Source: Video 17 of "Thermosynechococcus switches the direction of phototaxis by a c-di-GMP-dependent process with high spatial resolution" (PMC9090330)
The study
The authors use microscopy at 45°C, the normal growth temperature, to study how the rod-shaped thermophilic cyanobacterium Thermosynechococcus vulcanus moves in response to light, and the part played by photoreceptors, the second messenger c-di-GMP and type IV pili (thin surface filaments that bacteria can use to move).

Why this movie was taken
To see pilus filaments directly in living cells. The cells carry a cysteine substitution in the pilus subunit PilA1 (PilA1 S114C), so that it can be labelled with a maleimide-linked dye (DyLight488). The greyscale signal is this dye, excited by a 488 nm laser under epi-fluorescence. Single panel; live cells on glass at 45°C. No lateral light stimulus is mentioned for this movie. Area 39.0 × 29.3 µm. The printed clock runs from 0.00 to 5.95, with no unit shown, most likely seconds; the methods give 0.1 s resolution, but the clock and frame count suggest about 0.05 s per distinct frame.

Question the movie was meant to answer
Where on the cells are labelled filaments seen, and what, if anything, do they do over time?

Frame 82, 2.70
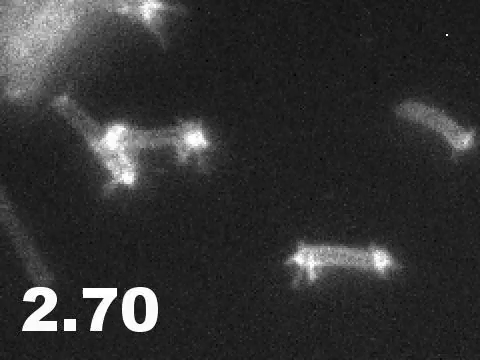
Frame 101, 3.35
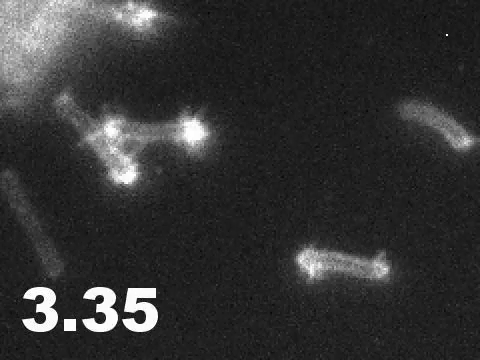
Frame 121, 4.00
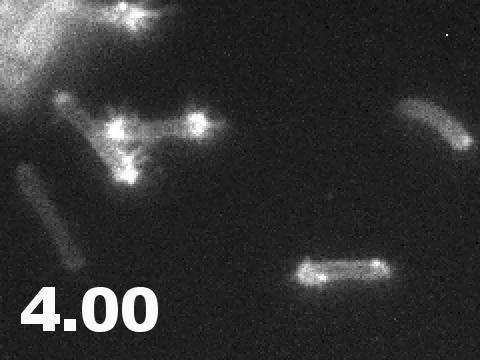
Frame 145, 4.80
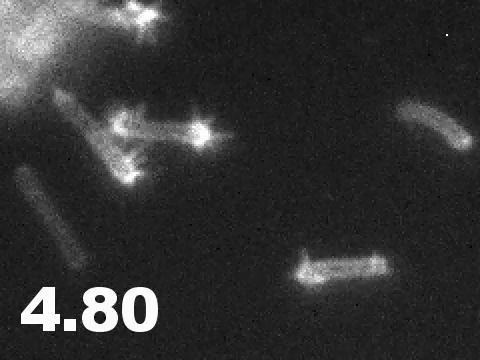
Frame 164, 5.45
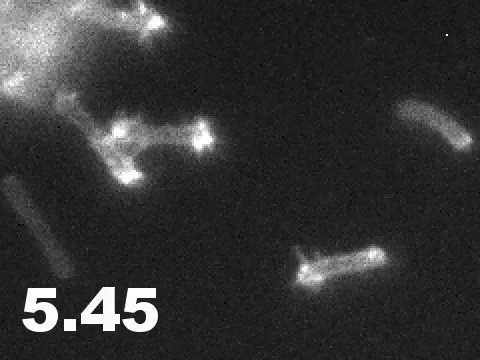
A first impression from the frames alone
Pilin label at a pole opens into a ring-like spot with a darker centre and pili radiating from its rim. Seen: around 3.85-4.55 the polar glow is not a filled blob. The close-ups show a mottled ring with a darker middle, and several short filaments plus one axial filament radiate from it. At about 4.25-4.90 the same cell's opposite pole opens into a C-shaped fringe. Inference: pilus bases, or the pilin pool feeding them, may sit in an annulus just behind the pole tip and become visible when the pole tilts or rolls. This would also explain why the central cell's legs leave its side about 1 µm behind the tip. The notes mention a fringe but not a ring. Camera noise, a defocused envelope outline or a chance set of short pili could imitate it.

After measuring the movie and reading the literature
Apparent pilin ring is an open crescent
The glowing end of one bacterium looks like a ring of pilus protein in single frames, but lining up and averaging frames shows an open U with a bright tip and no back edge, which a dye-coated cell end seen from the side could give.

Thermosynechococcus pulls itself along with type IV pili at both cell ends. The first reader saw one labelled end change from a filled glow to a dark-centred ring and suggested that pilus bases form an annulus behind the tip. Testing that directly would need unclipped raw images, a defocus control and labelled machine proteins; none is available here.

Something is there. At the neighbouring cell's right pole the interior is darker, with side lobes and radiating pili. But only 120 of 180 frames are distinct, the objective is NA 0.6 (about 0.53 µm, or 6.5 pixels), and the pole is partly clipped.

The aligned average is a U. Two lobes sit 14 pixels (1.1 µm) apart around a centre about 10% darker and join a bright tip. A back rim above 5 grey levels appears in 1 of 49 distinct frames and above 10 in none; within the claimed interval it is 1 of 25. An enclosed minimum is essentially absent in 8 of 10 averaged windows. The exceptions count against me: 7 levels at 135-142, present in both half-averages, and 3 in a heavily clipped window. Simulated rings of 5-6 pixels radius give 36-90 levels, but a 4-pixel ring would escape.

The hollow deepens and then fades, but it is already there at 106-113 and remains in 92% of frames at 162-180. It is deeper when clipping is less (r = -0.46), so part of the 'opening' is display saturation.

For this pole, I favour uneven labelling of a polar cap by pilin and short pili, seen side-on (about 65%). In a simple model a cap beats an annulus in 8 of 8 windows and a solid blob in 7 of 8. The support is limited: residuals exceed noise, the best caps are often at the grid limit, focus was not fitted, and the pole is wider than the body.

The shape does not generalise. The clear, persistent U is at 1 of 4 poles measured. The cell's left pole is a crescent, with a dip in 2 of 4 windows and no ring. The central cell's poles are two or three uneven, changing spots. Video 18's poles are mostly clipped blobs; the TIRF movies are no fair test, though one frame of video 20 has a loose cluster of puncta.

Figure 8 and the passages I read report polar pili and no ring. Polar rings of pilus machines are already known in Nostoc. The ring as claimed is mainly noise, clipping and projection; a ring of 0.65 µm or less stays untestable.

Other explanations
1. Annulus of pilus bases or pilin behind the tip (the first reader's idea): about 8%. For: side lobes; the 7-level pocket; patchy flank spots on the central cell. Against: no back rim in 48 of 49 frames at 5 levels, bright tip, worse fit in 8 of 8 windows. A ring 0.65 µm or less across cannot be excluded.

2. A few discrete pilus clusters or a chance bunch of short pili, without a continuous cap: about 15%. For: the central cell's poles resolve into two or three uneven, changing spots, and one spot is the base of a leg-like pilus. Against: the U at the neighbour's pole is continuous in averages. At NA 0.6 it cannot be cleanly separated from the best explanation.

3. Defocus as the main cause: about 8%. For: the polar glow is wider than the body. Against: thin pili are sharp there in the same frames. No bead control exists.

4. Pure noise on a filled blob: under 5%. Mean dips of 24-36 levels at 120-161 and odd/even halves agree. Noise does explain the mottling (sd 12.6, neighbour-pixel correlation 0.56).

5. Clipping as the cause of the hollow: rejected, since clipping flattens peaks and cannot make a minimum; it only modulates how deep the hollow looks.

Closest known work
Nearest: PMC11407516 (opened): in Nostoc punctiforme, T4P systems 'are arrayed in rings at each end of the cell, adjacent to the septum'. Same: polar rings of pilus machines in a cyanobacterium. Differs: filamentous species, tagged machine proteins; here it is pilin in a free rod and no ring is shown. Nothing is left as new beyond a possible uneven labelling of the pole.

PMC12288463 (opened), review: bipolar rings in N. punctiforme, PilB crescents in Synechocystis; motor relocalisation in T. vulcanus hypothesised, not demonstrated.

PMC13710413 (opened): in Synechococcus elongatus UTEX 3055, PilB and PilT1 form membrane-associated puncta enriched at the poles. Closest in cell shape; no ring in the passages read.

PMC10653833 (opened): Myxococcus polar PilQ clusters.

PMC9239167 (opened): no match for ring or maleimide.

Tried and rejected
First registration script failed and was rewritten. Run: odd/even averages, enclosed-minimum test with simulated rings, U and filled shapes, axis-straightened profiles, clipping correlation, three-model fit, then after review a per-frame back-rim count, four-pole count and wider model grid, and location of enclosed minima at the left pole. A focus offset was not fitted (only z0 = 0). The large enclosed minima first found near the neighbour's left pole (13-15 levels) were rejected as the gap between touching cells. The faint cell was considered as a no-pili control but is too dim to be matched. Methods and Figure 8 were read in the same batch as the first pixel checks, before the explanation was fixed.

